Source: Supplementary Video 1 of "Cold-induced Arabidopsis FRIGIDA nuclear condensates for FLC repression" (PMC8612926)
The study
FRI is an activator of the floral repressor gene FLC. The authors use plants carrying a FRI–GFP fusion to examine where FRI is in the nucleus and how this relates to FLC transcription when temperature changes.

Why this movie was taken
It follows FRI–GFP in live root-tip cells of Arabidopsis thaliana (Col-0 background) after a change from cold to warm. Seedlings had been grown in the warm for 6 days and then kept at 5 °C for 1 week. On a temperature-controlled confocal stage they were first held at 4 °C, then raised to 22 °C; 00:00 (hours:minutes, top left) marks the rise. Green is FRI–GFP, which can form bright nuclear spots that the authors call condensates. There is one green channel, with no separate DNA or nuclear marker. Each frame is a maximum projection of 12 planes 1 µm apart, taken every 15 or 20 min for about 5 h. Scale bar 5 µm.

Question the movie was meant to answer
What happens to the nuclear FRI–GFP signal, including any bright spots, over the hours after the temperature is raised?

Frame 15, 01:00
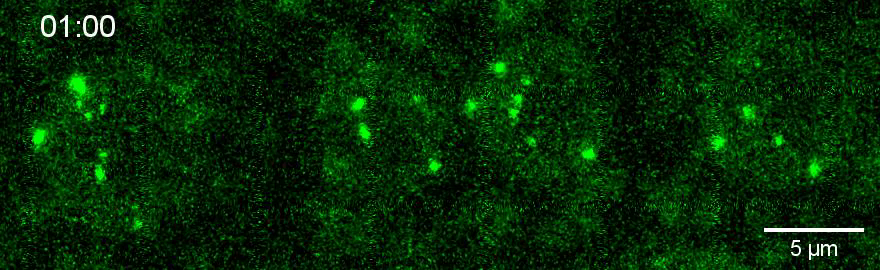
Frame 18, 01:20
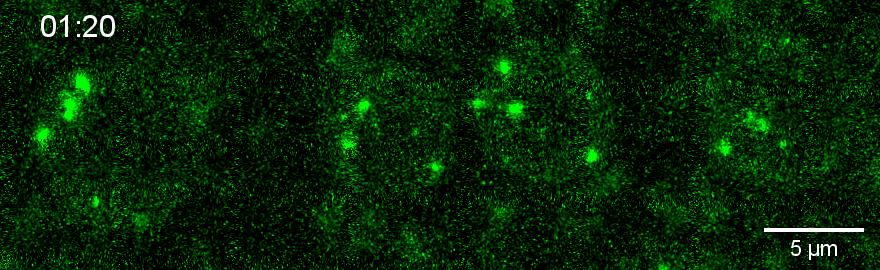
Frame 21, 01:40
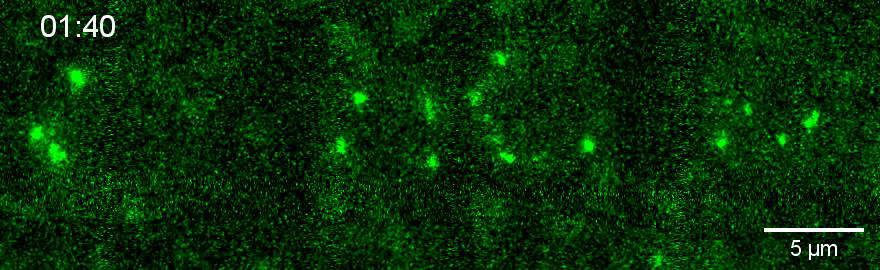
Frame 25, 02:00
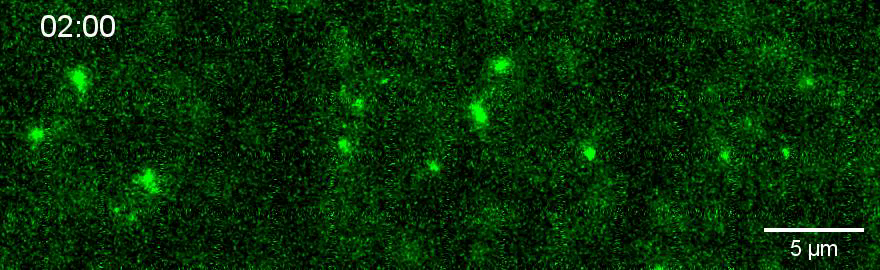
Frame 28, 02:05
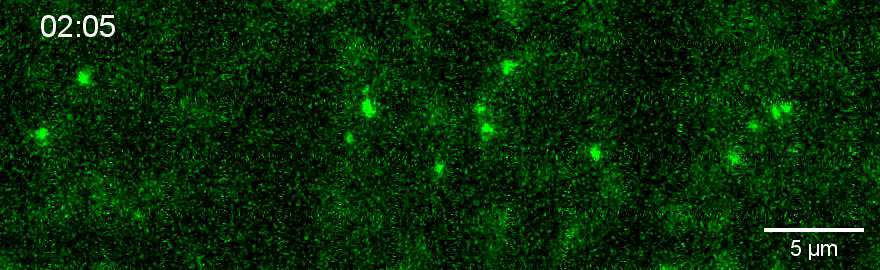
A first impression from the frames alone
Each of three nuclei has about one large roaming FRI body alongside two or three fixed ones. Seen in frames: the two main bodies of the first nucleus stay about 3.3 µm apart from 00:00 to about 03:00. One other large body occupies a different site in most frames: beside the upper anchor (01:20), beside the lower anchor (01:40), almost 5 µm away (02:00), inward (02:25), against the lower anchor (02:45), between the anchors (03:00), against the upper anchor (03:20). The third and fourth nuclei can be read the same way, with one displaced body plus about three that hold their places. The notes describe these as separate losses, gains, fusions and splits. One persistent traveller per nucleus accounts for most of them with fewer events. Inference: the two classes could have different compositions, for example chromatin-tethered FRI versus FRI associated with a mobile nuclear body. Established knowledge: plant Cajal bodies can move through the nucleus and meet one another. Identity across 15–20 min gaps is not proven.

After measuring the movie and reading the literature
Some FRI bodies stay put; others relocate
In two of four nuclei filmed during warming, most bright bodies of the flowering regulator FRIGIDA keep their places for about two hours while another bright body is found more than a micrometre away in most successive images, but the film is too slow to show that it is always the same body.

The tests that would show one body travelling could not be passed here. Consecutive positions and brightness of the displaced body are no more alike than in shuffled order in nuclei 1, 3 and 4. With 15-20 min gaps a fast traveller and a body that vanishes and re-forms look the same, so identity is untested. No second channel exists, so tethering and composition are untested too.

What is seen is unequal positional stability. Without choosing anchors, I aligned each nucleus by the consensus shift of its bright bodies and asked how far each lay from a body in the next image. To 02:45, 65 of 90 had a match within 0.45 um, 9 at 0.45-1 um, and 16 had none within 1 um. Thirteen of those 16 come from nuclei 1 and 4; nucleus 3 gives 2 of 27 and nucleus 2 gives 1 of 20. In nucleus 1 the two fixed bodies stay 3.40 +/- 0.08 um apart while the displaced body moves more than 1 um in 5 of 5 linked steps; in nucleus 4 it does so in 7 of 7, in nucleus 3 in 3 of 7. Drift or rotation would move all bodies together.

The stated rule, about one roamer in each of three nuclei, is only partly met. Exactly one bright extra cluster is present in 18 of 24 images of nuclei 1, 3 and 4, and in 1 of 8 of nucleus 2. Nucleus 1 has two at 00:45 and none at 02:05, when its anchors also dim.

In the cooling movie, 31 of 164 bodies lack a match within 1 um, spread over all five nuclei, but distances there fall off smoothly and include faint short-lived bodies, which favours a continuum over two classes. Two of five nuclei show a clear roamer by eye; in one it appears to join a fixed body and the total brightness is roughly kept, a single event that growth in the cold could mimic.

The paper reports growth, fusion and fluctuating number. Extended Data Fig. 8 plots size and number; Figs 1 and 2 and Extended Data Fig. 3 show no mobility data, and the review-file passages searched do not mention it. The nearest work opened, a review of plant nuclear bodies, already describes moving, fusing Cajal bodies. What is left as new is mixed positional stability among FRI bodies in one nucleus, shown well in two of four nuclei. It cautions against reading every change in body number as formation or loss. Imaging every few seconds, with photoconversion of one displaced body, would decide.

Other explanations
1. Displaced bodies dissolve and re-form elsewhere (about 30%). For: no continuity in position or brightness; FRI amount is changing; Video 2 has faint short-lived bodies. Against: neighbours persist; count near one in N1, N3, N4.
2. Several mobile bodies, a different one bright each time (about 20%). For: several spots in N1 at 00:15-01:00. Against: one large body at 01:20, 01:40 and 02:00.
3. A continuum of mobility rather than two classes (about 50%; it concerns the classes, so it overlaps with the others). For: Video 2 distances per 0.25 um fall smoothly, 93, 16, 13, 11, with a tail to 5 um; 6 of 27 in N3 lie at 0.45-1 um. Against: Video 1 pooled has few intermediates (56, 11, 4, 3, then 16 beyond 1 um).
4. Drift, rotation, splicing or focus: under 3% for N1 and N4 as the whole cause; focus probably explains the 02:05 dimming.
5. Displaced body lies outside the nucleus or in another layer (about 7%); no nuclear marker.
6. Growth rather than merger in Video 2 (about 30% for that event): bodies enlarge in the cold generally (Extended Data Fig. 8n). Against: abrupt change at contact.
7. Either class is Cajal-body associated: open; partial U2B'' overlap in fixed cells.

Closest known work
NEAREST OPENED: PMC9445803 (review): plant Cajal bodies fuse, divide and move in and out of the nucleolus, and DCL1 bodies diffuse around the nucleoplasm. Same: moving, fusing plant nuclear bodies. Left as new: FRI bodies of unequal positional stability in the same nucleus. Boudonck 1999, which it cites on coiled-body movement in living plant cells, is probably closer but could not be opened.
PMC535927 (opened): artificial nuclear particles in animal cells show confined, obstructed, simple and directed motion, up to 4 um in 20 min, linked to chromatin density. Same: confined and mobile particles, similar distances. Differs: system and material.
PMC11962161 (opened): FCA particles in Arabidopsis roots, larger ones slower. Differs: protein and time scale.
PMC8612926 (source): growth, fusion, number fluctuation.
PMC10338334 and PMC10338335 (opened by keyword): no body movement found.
PMC11058242 (not opened; abstract): photobodies at defined landmarks.

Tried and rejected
Came out against the reading: position continuity (P 0.64, 0.13, 0.60) and brightness continuity (P 0.15, 0.90, 0.50); same-window count 18/24, or 19/32 with nucleus 2, replacing 16/18; no clean two-class split in Video 2. My earlier claim that similar brightness supports identity is withdrawn (CV 0.47, 0.23, 0.23). In Video 2 the 'fixed' pair of nucleus 4 changes spacing from 3.26 to 2.40 um, and nucleus 2's third body is faint, roughly doubles in brightness and makes one 5.1 um jump, so it may not be one body. Anchor steps in Video 2 were measured from the pair's midpoint, which understates them.
Rejected: drift or splicing as the main cause; exactly one roamer in every nucleus; arrest of roaming in all nuclei after 02:45 (unselected test after that has 4 of 20 bodies beyond 1 um). Unusable: automatic anchors after 03:20 in nuclei 3 and 4; loose detection.

